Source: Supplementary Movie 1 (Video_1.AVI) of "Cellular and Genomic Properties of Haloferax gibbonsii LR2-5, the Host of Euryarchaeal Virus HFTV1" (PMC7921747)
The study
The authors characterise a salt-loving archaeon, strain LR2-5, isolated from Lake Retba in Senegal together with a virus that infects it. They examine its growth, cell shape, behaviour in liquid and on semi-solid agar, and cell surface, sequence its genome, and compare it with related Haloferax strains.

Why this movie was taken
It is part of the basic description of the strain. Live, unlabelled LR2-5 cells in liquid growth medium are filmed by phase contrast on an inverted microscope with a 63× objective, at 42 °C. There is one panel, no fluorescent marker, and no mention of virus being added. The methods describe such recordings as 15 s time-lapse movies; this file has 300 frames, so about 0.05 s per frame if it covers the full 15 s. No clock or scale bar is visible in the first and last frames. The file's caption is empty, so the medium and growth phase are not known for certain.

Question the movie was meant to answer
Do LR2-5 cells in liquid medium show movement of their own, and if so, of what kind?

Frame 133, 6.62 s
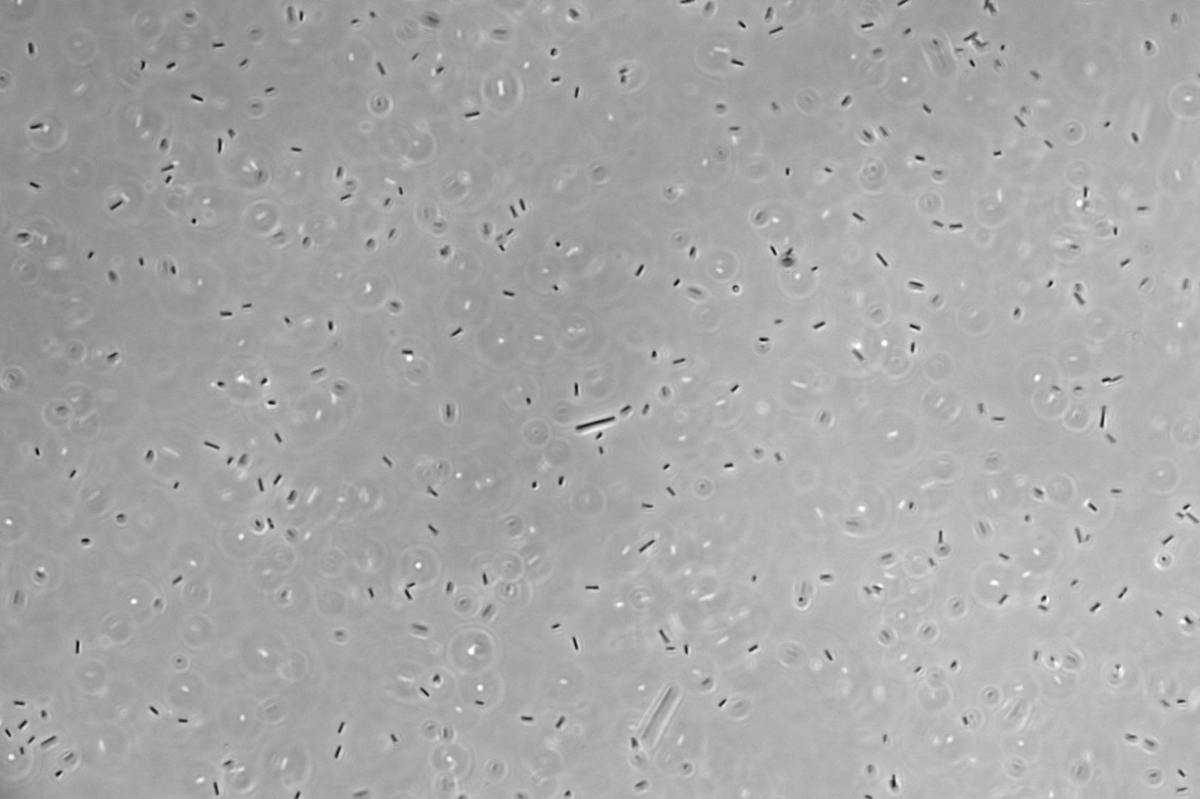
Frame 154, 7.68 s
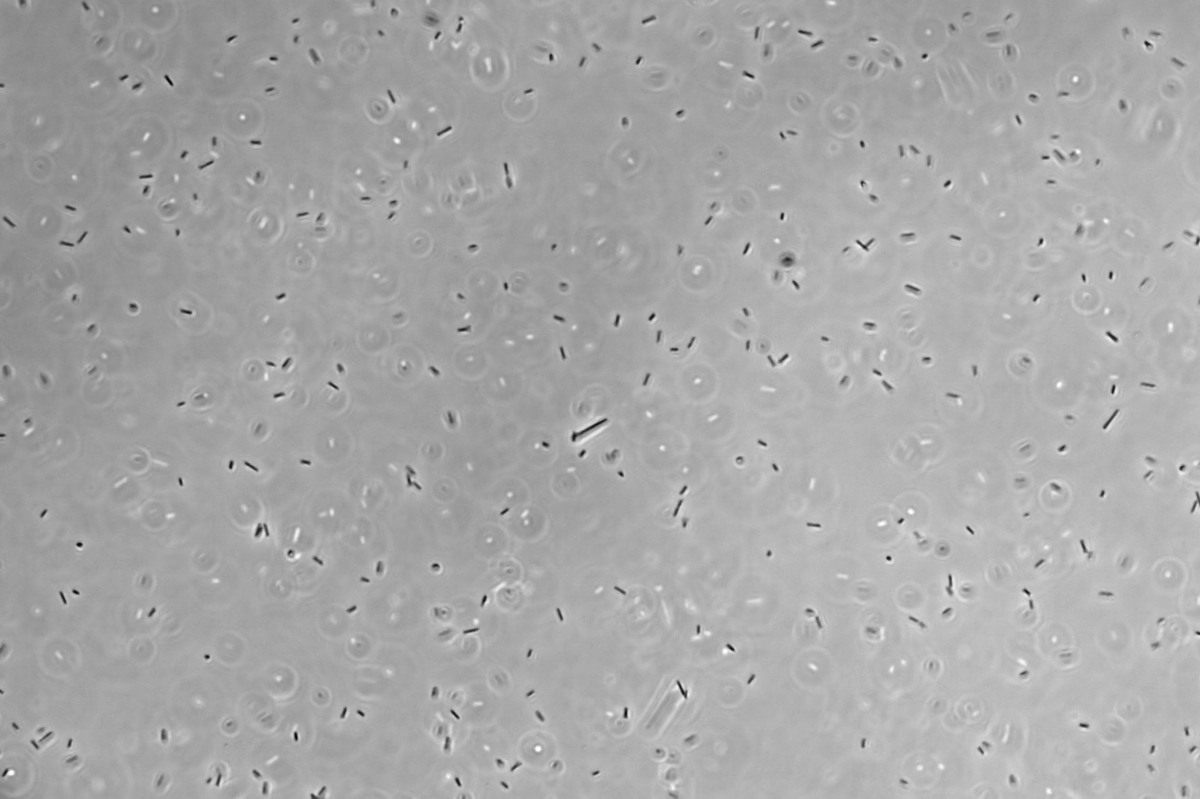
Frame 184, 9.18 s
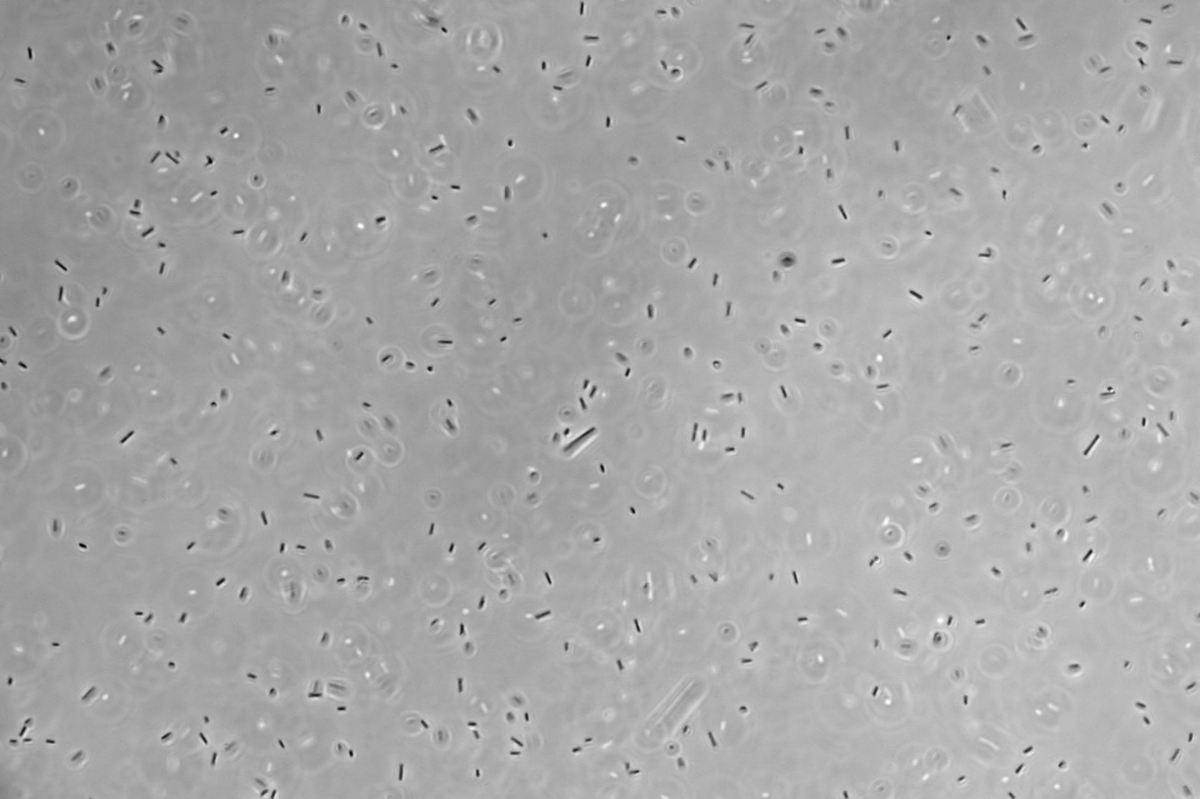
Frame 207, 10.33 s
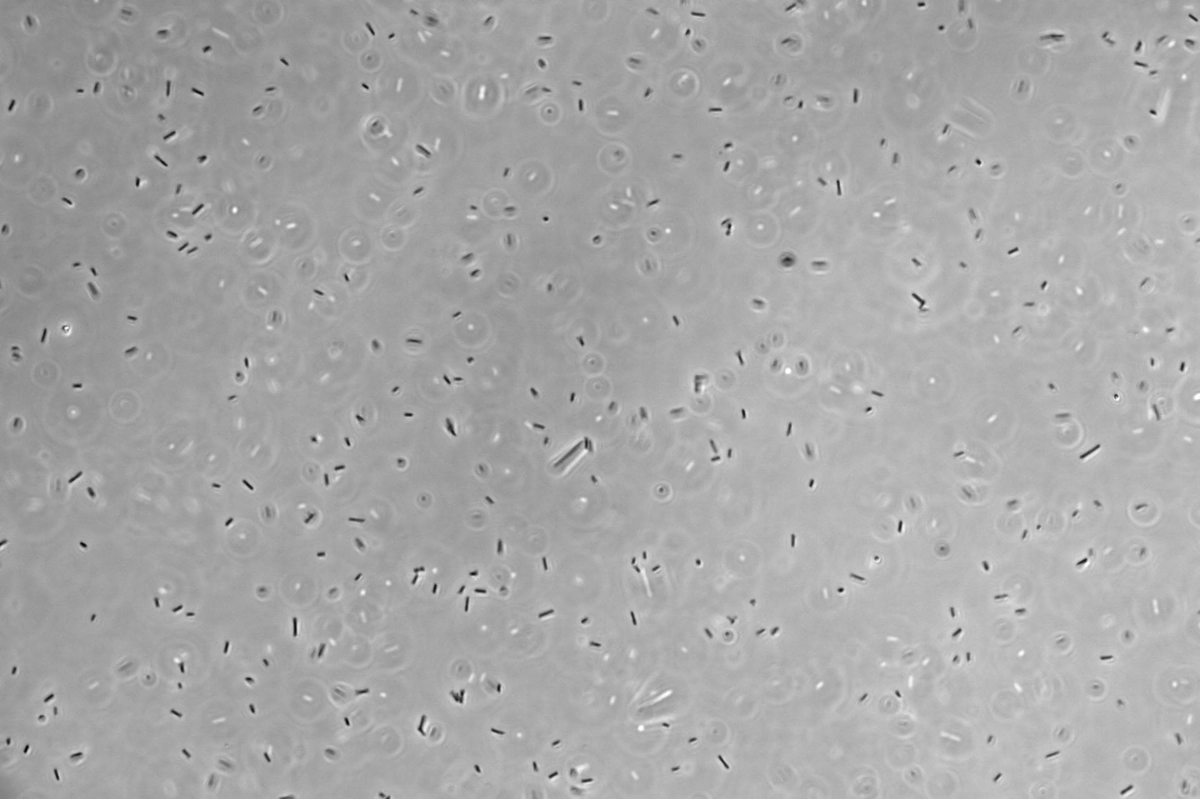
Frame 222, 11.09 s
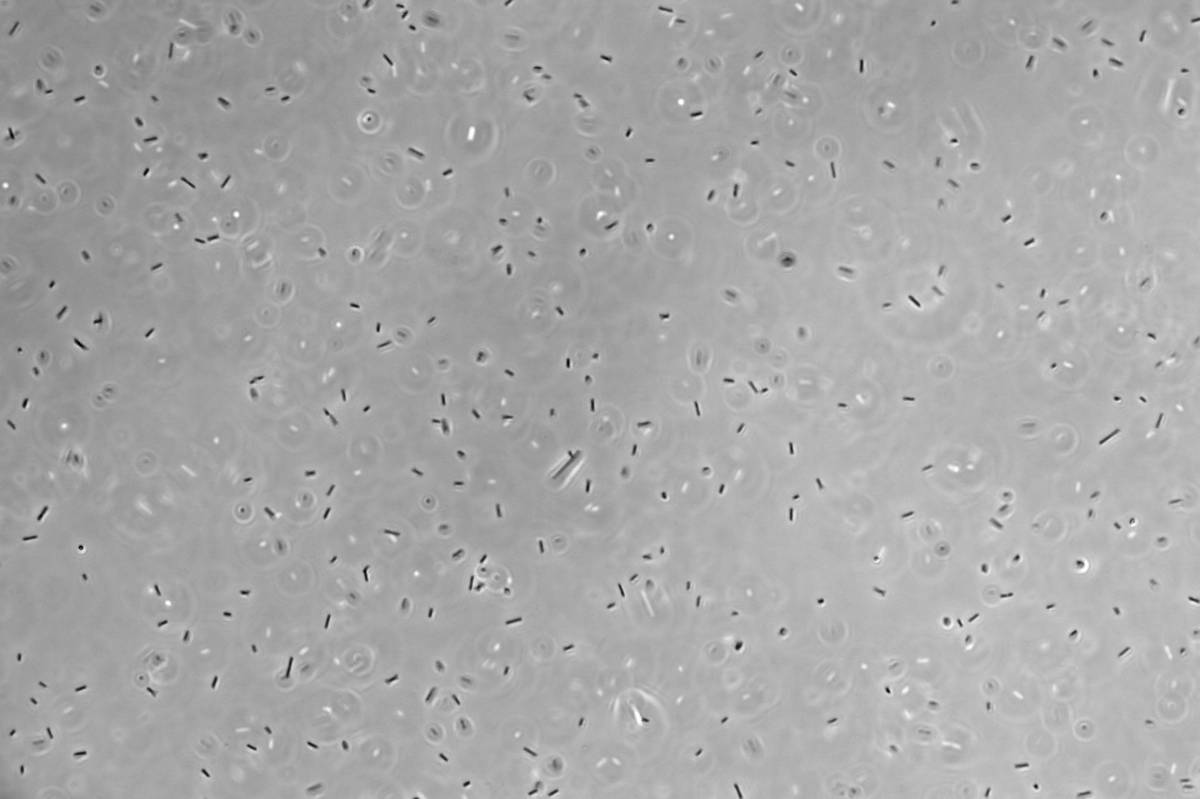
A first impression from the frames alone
An elongated focused rod shuttles back and forth along its own axis, which makes it a strong candidate for a motile long cell. Seen in frames: a rod about twice the usual length stays near focus for over 8 s. It moves along its axis from about 7.3 to 8.5 s, and barely advances until about 10.3 s. It then travels about one and a half of its own lengths the opposite way until about 12 s, reverses again and runs back for more than two lengths by the end. It never turns round, and its axis goes from upright to nearly level meanwhile. The notes recorded only the late levelling. Sedimentation, a passive crystal or steady flow would not give two opposite trips along the body axis. Inference: this is an elongated or pre-division cell with working archaella, swimming more slowly than short rods and reversing at least twice. That strengthens the case that some other long bodies are cells.

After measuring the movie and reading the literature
A long archaeal rod swims back and forth
One unusually long cell of a salt-loving archaeon was tracked swimming forwards and backwards along its own length, reversing clearly twice in about eight seconds, much as the shorter cells around it do.

Rods of this archaeon swim with archaella, rotary filaments that push or pull as the motor switches. The first reader saw one long rod shuttle along its axis and inferred a living long cell. For this one cell, tracking agrees.

What could not be tested comes first. There is no other movie, stain or deletion strain, so the engine (archaella), a septum and archaella at both poles remain inference. No constriction was visible.

The rod was found in 168 of 168 frames at constant length. It advanced 38 px, nearly stalled, returned 41 px and ran 60 px forward again, while drifting about 20 px sideways and turning 80-90 degrees. An automatic rule finds two reversals.

Is it self-propelled? A thermally jostled rod moves almost equally along and across its axis. Here displacement squared over 1 s was 28 times larger along it, and axial velocity persisted for about half a second while sideways velocity had almost no memory. Its own turning predicts thermal axial diffusion near 5 px2/s; the measured value at 1 s is 178. Idle objects 41-46 px away on three of four legs moved only 3-7 px/s and did not make the trips. Nine of 11 other slow track segments showed no such persistence; two did, and are probably hesitant swimmers. Axial bias by itself proves little, since 367 of 375 elongated tracks have it. On the last leg a nearby idle object shared the rod's vertical drift but not its horizontal motion.

Two extensions fail. The rod is slow on average but peaks near the short-rod median, and at least three other fairly long cells swim at full speed, so length alone does not slow cells here. The long central bodies drift steadily without persistence in three of three segments, so this rod does not make them cells; one segment diffuses more than predicted, so they are not proven passive.

I had suspected that this cell slows unusually after reversing. Under the same automatic rule for all rods, only one of two reversals was unusual, so I keep it only as a weak lead.

The paper uses the movie to show swimming and gives a mean speed; its motility section, Figure 1 and Table S1 do not treat reversals or long cells. The nearest result is Haloferax volcanii, which reverses often and whose longer cells usually have archaella at both poles. What remains new is one measured long cell in this strain: an ordinary finding, well supported.

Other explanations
1. Passive crystal, debris or dead cell: about 0.02. Against: ratio 28 where a free rod gives 1.2-1.4, persistent axial runs, two opposite trips. Simulated 1-D walks reach the observed 1 s MSD in about 0.03% of runs, 2% with inflated D.
2. Flow or stirring by neighbours: about 0.03. Against: idle objects 41-46 px away did not share the axial trips on three legs. For: partial vertical match on the last leg, and no close idle object on leg 1.
3. Different rods linked: under 0.02.
4. Pushed or towed by a small cell: about 0.03. One touches it at about frames 110-132 and leaves; none is seen attached later.
5. Partial attachment or tether as a modifier of swimming: about 0.1. For: long stall, and a tilted body, probably the same cell, stayed there about frames 80-125. Against: the third leg passes the earlier turning point near +40 px and reaches +59 px.
6. Pilus-driven twitching: under 0.03. Not tested directly; the paper shows pilin genes (Figure 4B) but the passages read report no twitching.

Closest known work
Nearest: PMC6509185 (opened by passages), Haloferax volcanii. Same: wild-type rods reverse often, two speed classes (2.2 and 4.2 um/s), longer or constricting cells usually carry archaella at both poles. Different: other species, and the passages read give no track of an identified long cell. Left as new: one tracked long cell of LR2-5, with numbers.

PMC7478972 (opened by passages), Haloferax sp. and Haloarcula sp.: run-and-reverse in 3D, 1.9-2.2 um/s, equal speed both ways, runs of 12-15 s. Same mode; slower cells, longer runs.

PMC5435708 (opened by passages), cephalexin-lengthened E. coli: long cells run, stop or reverse, moving back and forth, more slowly. Closest in behaviour; a bacterium with a different motor.

PMC11588486 (opened by passages), MinD2 in Hfx. volcanii: links rod shape, polar archaella and motility; no long-cell track in those passages.

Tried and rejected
Fast slowing after reversal as a trait of this cell: dropped after automatic turning points. 'Four' fast long rods: narrowed to at least three cells. Range test for Brownian motion: not decisive. Axial bias alone as proof: rejected, nearly all elongated tracks have it. Speed against darkness as a focus proxy: weak (r = -0.19). Long central bodies as motile: 3 of 3 segments show steady drift of 7-8 px/s without persistence; however, in 1 of the 3 the axial diffusion (6-7 px2/s) exceeds its rotational prediction (0.9), so passivity is likely, not proven. Passive predictions were also too high for two short objects whose angle is noisy. Search for archaeal stalling or bipolar tug-of-war: nothing on point in the results.

